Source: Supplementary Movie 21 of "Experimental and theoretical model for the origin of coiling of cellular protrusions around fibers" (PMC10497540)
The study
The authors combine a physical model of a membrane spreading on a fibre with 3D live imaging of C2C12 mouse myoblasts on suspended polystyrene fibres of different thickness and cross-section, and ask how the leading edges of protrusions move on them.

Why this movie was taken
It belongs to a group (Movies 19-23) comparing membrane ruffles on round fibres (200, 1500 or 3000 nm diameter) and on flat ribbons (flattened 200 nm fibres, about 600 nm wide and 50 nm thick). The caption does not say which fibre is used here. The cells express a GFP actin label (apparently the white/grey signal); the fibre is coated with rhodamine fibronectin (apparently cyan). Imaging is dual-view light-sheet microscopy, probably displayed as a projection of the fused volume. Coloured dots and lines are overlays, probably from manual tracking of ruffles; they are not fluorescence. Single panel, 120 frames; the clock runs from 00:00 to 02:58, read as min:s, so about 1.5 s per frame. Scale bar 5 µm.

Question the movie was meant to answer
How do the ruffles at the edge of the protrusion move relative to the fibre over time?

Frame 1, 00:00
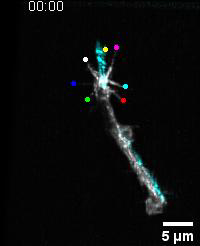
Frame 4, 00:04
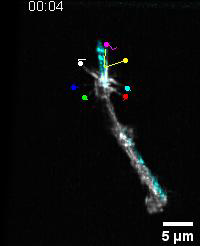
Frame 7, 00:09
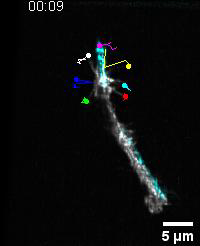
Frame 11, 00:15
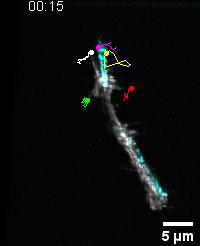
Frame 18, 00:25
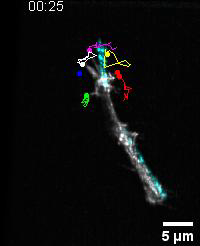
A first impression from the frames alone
The two opposite crossings may be the two halves of one turn around the fibre, taking about a minute. Seen in frames: one track begins on one flank of the fibre, passes over it early, stays on the other flank at about 00:25-00:45, lies over the axis at 00:51-00:55 and is back on its starting flank by 01:00. Its lateral position completes one out-and-back cycle while its position along the fibre varies much less. Between 00:55 and 01:00 it moves several micrometres sideways with almost no axial shift. Inference: a rigid rod pivoting in the image plane should lose forward reach as it swings out, whereas a tilted rib precessing round the fibre would keep its axial position and appear to lengthen as it leaves the axis. One crossing in front and one behind would then be a full revolution rather than a reversal. The notes left both readings open; the near-constant axial position favours circling but does not prove it. The actin under the track is faint in places and the first crossing involves a merge with another spike.

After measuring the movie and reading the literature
Actin spike probably swings back, not around ribbon
In one movie, one thin actin spike at the tip of a muscle precursor cell appears to cross a ribbon-shaped fibre and then cross back within a minute, and its tip path fits a swing that reverses better than one complete turn around the fibre, although depth could not be checked.

The test that would decide this, the depth of the rib at each crossing, cannot be run: the movie is a maximum projection. Continuity of the rib also failed at one point and is doubtful at another. What follows concerns 1 rib track, with 2 crossings, in 1 movie.

Around the tip of this myoblast protrusion actin ribs stick out like spokes, while the fibre runs on ahead. One rib, marked magenta by the authors, crosses the fibre to the left in the first seconds and crosses back about half a minute later. The first reader asked whether these are the front and back halves of one turn, arguing that the rib barely moves along the fibre while going sideways.

The two crossings are in the authors' track. The argument built on them fails. Forward reach is about 35 and 31 px at the crossings but 26 px at each later flank, so the tip drops as it swings out. Distance from the hub varies much less with swing, 33.4 ± 2.7 px. A rigid rib circling the fibre should pass its flanks midway between front and back crossings; instead both lie below both crossings. Once slow shortening is allowed, the fitted front/back separation becomes zero.

Some measurements go the other way. At 00:55-01:00 the tip does move 3.5 µm sideways with almost no change in reach. The rib is 13% shorter at the second crossing, so it is not rigid. Without shortening, the reversal ellipse beats the full-turn ellipse only modestly. Contrast under the dot is above the chance median but below the chance 90th percentile. The rib merges with a neighbour at f16, and at f39-40 the dot jumps nearly three times its usual step towards a ridge that already existed, although further out the rib's angle advances in order.

The source paper identifies the fibre as a flat ribbon, for which it reports angles fluctuating around zero and no wrapping. A reversal agrees with that. One caution remains: Movies 19, 20 and 22 look down the fibre, but Movie 21 shows it lengthwise, so angles measured here are projected angles. For the same reason I cannot tell an in-plane pivot from a partial turn and back. The effect on the published ribbon statistics is untested.

Sweeping filopodia are known in other cells; no mechanism was tested here. I put a reversing swing at about 80%, and a full turn at about 6%. The unprojected volumes, viewed along the ribbon, would settle it.

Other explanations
1. One full turn around the fibre. For: sideways motion at near-constant reach at f38-41, projected length rising from 30 to 35 px there. Against: reach lost on both later flanks, front/back separation fitted as zero. Survives only if rib length or tilt changed suitably. About 6%.
2. The track joins different ribs. For: merge at f16, pre-existing ridge at 30-35°, 10.2 px step at f39-40, contrast near 1 at f12-13, f18-20 and f31. Against: the outer rib's angle advances in order over f33-42. About 40% for at least one hand-off; overlaps with the swing reading. If so, neither one swing nor one turn by a single rib is shown; about 10% that the out-and-back is wholly produced by hand-offs.
3. Drift of hub or fibre. Against: hub x stays within 102.7-106.6 px in sampled frames while the tip ranges over more than 40 px. Under 3%.
4. Track without any rib beneath it. Against: ribs directly visible at f1-2, f33-37 and f41-42. For: overall contrast below the null 90th percentile. Under 5% for the whole track.

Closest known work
Nearest: PMC10497540 (opened), the source: same cell and movie, already reporting non-persistent back-and-forth angles on ribbons. Left as new: only the frame-by-frame geometry of this 1 track and the note that the fibre lies lengthwise in this movie; no new biology.
PMC8960877 (opened, passages): filopodia sweep and rotate about their base, free tips mean 0.4 ± 0.4 deg/s, with a cited 2D macrophage sweep of 1.2 rad/s. Same kind of motion; differs in cell types and in lacking a suspended fibre; its twist mechanism is not tested here.
PMC9982589 (opened, passages): coiling cycles at protrusion tips on suspended fibres, measured as coil width; single ribs not tracked in the passages read.
PMC10739969 (opened): correction to acknowledgements only.
Abstracts only: PMC5736583, right-screw rotation of growth cone filopodia; PMC7374753, freely swinging 'twines' of fibroblasts on fibres.

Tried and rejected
Full-turn ellipses at four amplitudes, with and without shortening, never beat the constant-radius or reversal models. A free circle centre moved between 0.8 and 2.5 px along the fibre with the frames used, so the fixed hub is used. The rib-contrast test is only moderately above chance because many ribs crowd the hub, and does not settle identity. The red channel, used as actin-only, is contaminated by overlay lines and compression, leaving the axis partly unreadable at f3-16. A first version of the contrast script failed on missing values and was rerun. Frame 20 was a mis-pick, kept in a check's summary but left out of a check's fits; the f19-20 and f20-21 steps in a check reflect it.

